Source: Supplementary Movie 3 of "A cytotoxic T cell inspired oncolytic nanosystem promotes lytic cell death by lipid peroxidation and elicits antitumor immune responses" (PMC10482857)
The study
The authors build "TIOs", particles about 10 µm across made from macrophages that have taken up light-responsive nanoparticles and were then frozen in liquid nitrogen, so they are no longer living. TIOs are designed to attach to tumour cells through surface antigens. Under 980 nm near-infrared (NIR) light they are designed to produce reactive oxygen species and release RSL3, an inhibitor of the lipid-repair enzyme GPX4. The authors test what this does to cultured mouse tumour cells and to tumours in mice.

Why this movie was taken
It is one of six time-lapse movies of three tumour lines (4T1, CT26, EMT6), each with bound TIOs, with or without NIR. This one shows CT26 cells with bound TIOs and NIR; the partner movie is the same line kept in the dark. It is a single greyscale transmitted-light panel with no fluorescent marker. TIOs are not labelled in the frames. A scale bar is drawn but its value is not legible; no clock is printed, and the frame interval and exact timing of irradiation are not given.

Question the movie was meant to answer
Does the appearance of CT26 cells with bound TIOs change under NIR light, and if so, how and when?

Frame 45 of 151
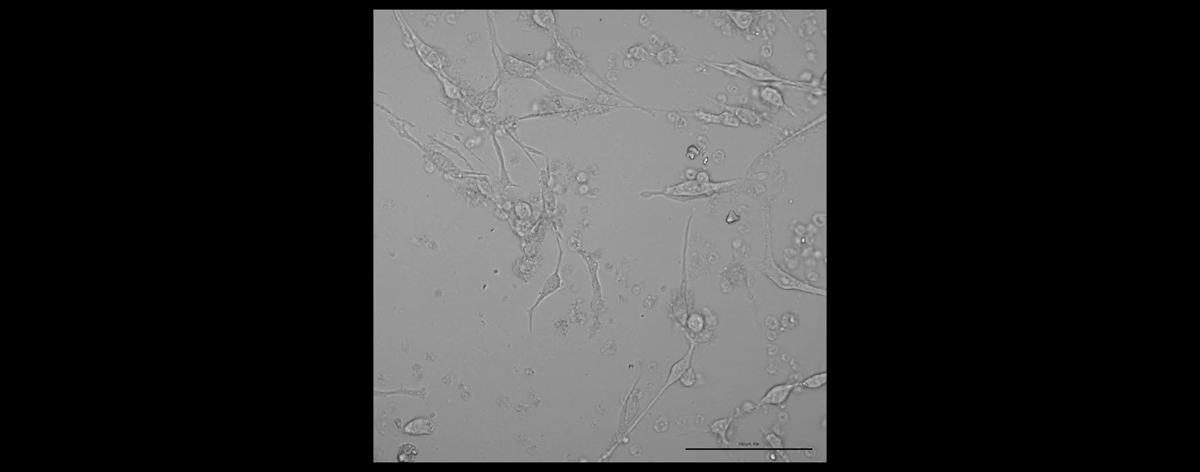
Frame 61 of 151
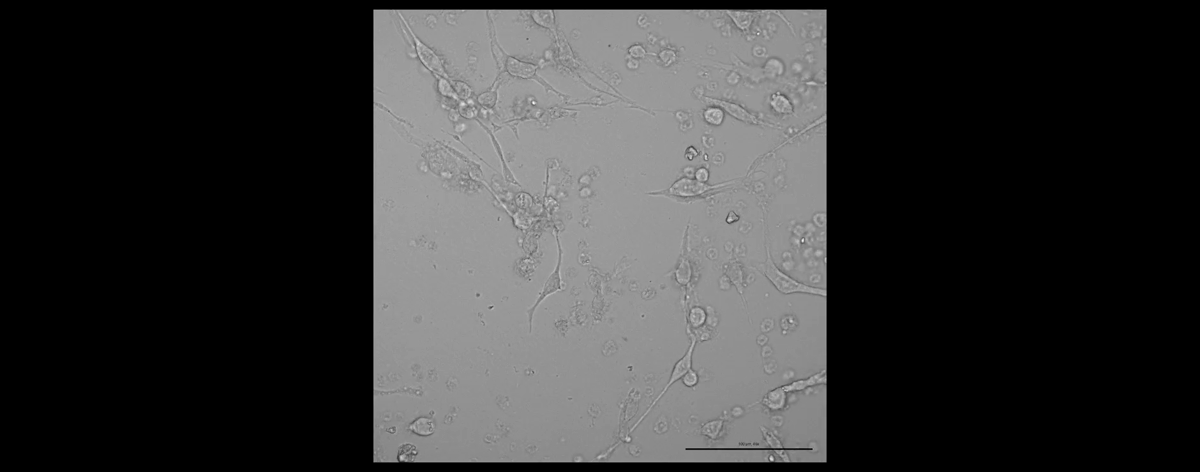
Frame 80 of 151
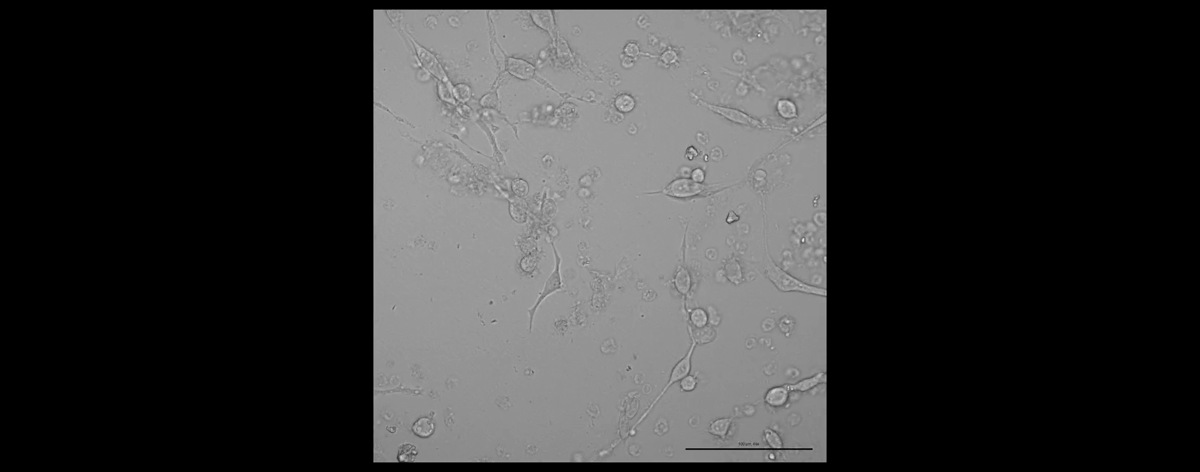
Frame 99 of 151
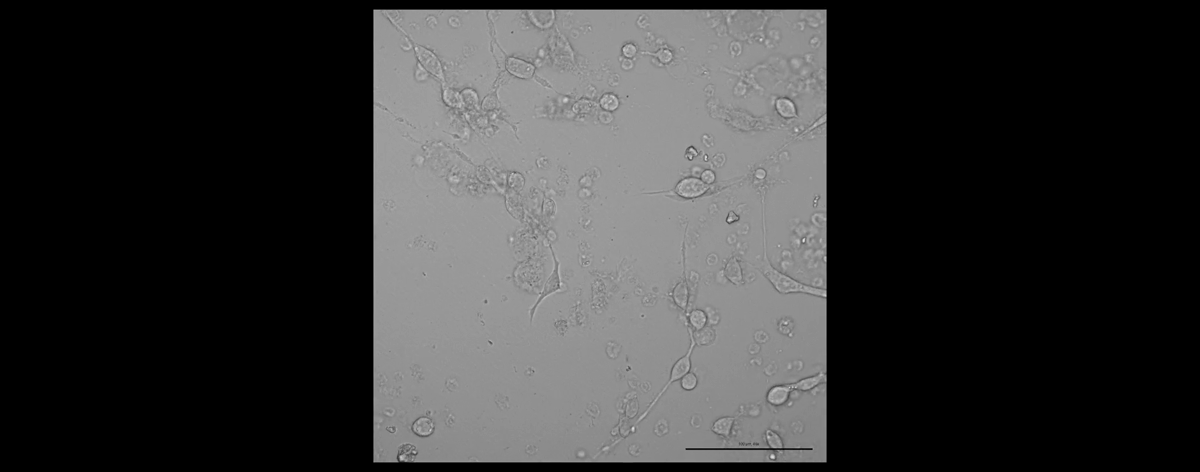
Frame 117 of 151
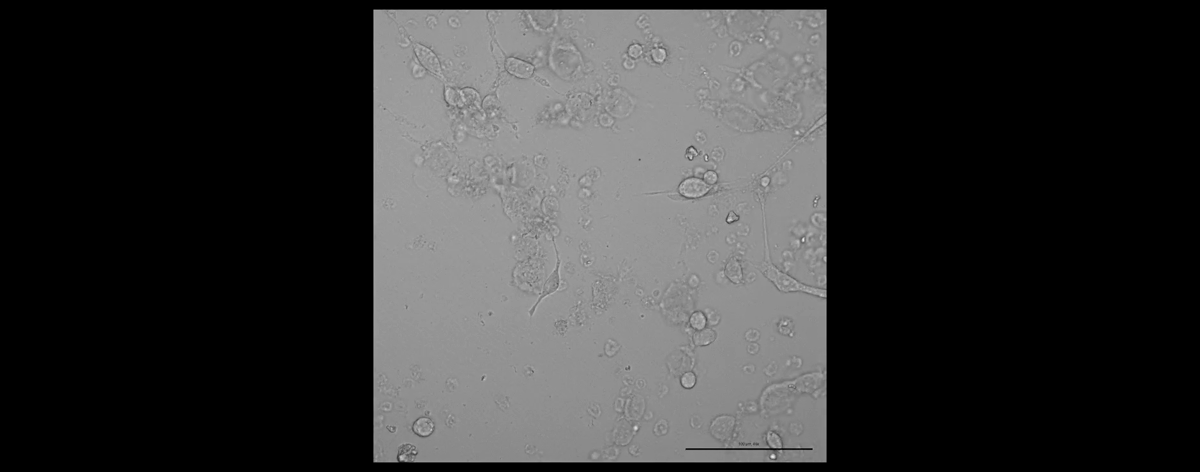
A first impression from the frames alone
A rounded cell stays intact while isolated and travelling, then lyses soon after docking on a granular cluster, at about the same time as the cell it touches. Seen: the sphere keeps a bright, sharp edge for roughly 40 frames while moving over bare substrate. It stops against the cluster by about frame 91-95 and is still refractile at 103. By 108 both it and the outlined granular cell it touches have become pale. Established elsewhere: ferroptosis can pass between touching cells. Inference: contact with damaged material or a dying neighbour may have brought its failure forward. This is one cell, and it may simply have reached its own threshold then. Fields can be chosen for this kind of natural contact test without manipulation.

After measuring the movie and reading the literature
Tethered dying cell bursts alongside its neighbour
A rounded tumour cell that seems to wander alone is tethered by a thread and carries particles, and it bursts within about two frames of the cell it comes to rest beside; this one pair does not show that contact hastened its death.

What cannot be tested comes first. Whether contact hastened this death needs lipid-peroxidation and dye-entry reporters, known TIO dose and a contact block. The frames have none of these, so cause stays open.

The sequence itself is mostly real, in one pair. A CT26 cell rounds up at frames 54-60, leaves its spindle neighbour at 61-64, moves about 56 um as a refractile sphere and comes to rest by 88-92. It and the granular cell beside it lose their outlines by 108.

Two words mislead. The cell is not isolated: a thin line joins it to the network at 46-62, and TIO-sized particles ride with it from 64-65. Nor does it simply dock: both bodies approach and slow together, as if reeled in on a shared link (the pulling is inferred). About 6 um of granular material still separates the outlines.

The sphere widens every frame from 102 to 107; the neighbour's rim recoils from 103 and its outline fades at 106. Visible failure of the neighbour therefore follows the start of the sphere's swelling. Which outline is finally lost first is unresolved: by eye the neighbour leads by about a frame, but the automatic fit reverses this.

Only 1 of 6 close pairs in the movie, this one, fails within a frame; the others differ by 4-18 frames. Eight of 16 timed cells fail at 107-116, one of them about 160 um away in the same frame as the sphere. Against my reading, close pairs are nearer in time than shuffled ones (p=0.03, six pairs), weakening to p=0.13 for twelve; a pre-chosen pair would match within a frame in only 4.2% of cases, though some close pair does so in 23% of shuffles. Local dose or slow spread could explain such correlation.

In Movie 5 the one sphere-on-cell contact followed bursts at 34-36 while its neighbour lasts to about 110. In Movie 1 one rounded cell, free of other cells from about frame 60 though touching one at 44, fails at 110-115. These are single examples, not rates. The dark CT26 movie showed no collapse in the frames viewed.

Supplementary Fig. 5 shows CT26 death is blocked by ferrostatin-1, and Revision Data Fig. 6d suggests about one minute per frame for EMT6; neither addresses contact. Properly controlled spread is already published (PMC11947162; PMC11639682). The most likely account is two dosed, linked cells failing within a common wave of lysis. Shared tension remains possible but rests on one pair.

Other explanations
1) Contact-driven spread of ferroptosis to the sphere (about 8%). FOR: neighbour outline fades about 1 frame earlier by eye; p=0.03 local correlation; mechanism published; the sphere fails roughly 16-20 frames after coming to rest, like the 14-18-frame lags of three touching pairs. AGAINST: the sphere swells from 102, before the neighbour's outline fades at 106; membrane contact is not seen; one followed contact in Movie 5 lasts about 80 frames without failure. Invisible earlier transfer is untested.
2) Shared tension or membrane link triggers both (about 7%). FOR: sphere edge, neighbour rim and nearby bright dot all reverse at 102-104. AGAINST: n = 1; recoil may simply result from swelling.
3) Particles gained at 64-65 set the time (about 5%). FOR: they ride with the sphere. AGAINST: unlabelled; dose not measurable here.
4) Drift, focus or splice artefact (about 2%). AGAINST: drift nearly 0, other cells in the same frames stay sharp.

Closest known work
Nearest: PMC11947162 (opened, passages). Same: lipid-peroxidation death and the effect of a dying neighbour. Differs: it used unexposed bystanders, alpha-catenin loss, iron chelation and lipid bilayers; here every cell may carry its own dose. PMC11639682 (opened, passages): ferroptotic waves at about 5.5 um/min crossing 35-118 um gaps without contact. Differs: large populations and ROS dye; no front was demonstrated here. PMC10657445 and PMC10987646 (title/abstract only): swelling and NINJ1 in ferroptotic membrane rupture. What is left as new: only one thread-linked pair swelling together, with no cause shown.

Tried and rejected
Circle fit before frame 74 gave unreliable radii; only centres used there. Step fits for B and several crowded cells (D, O, U, Q) were smeared; B was set by eye to 107 and the others left out of the pair test (X was set to 59 by eye, L and P nearly as fitted). Using the automatic value for B would make the AB gap 2 frames, not 1. The gradient-drop map was dominated by moving cells and debris and served only to find candidates. Pair test is small and hand-selected. No rate of failure of isolated versus touching cells was measured.

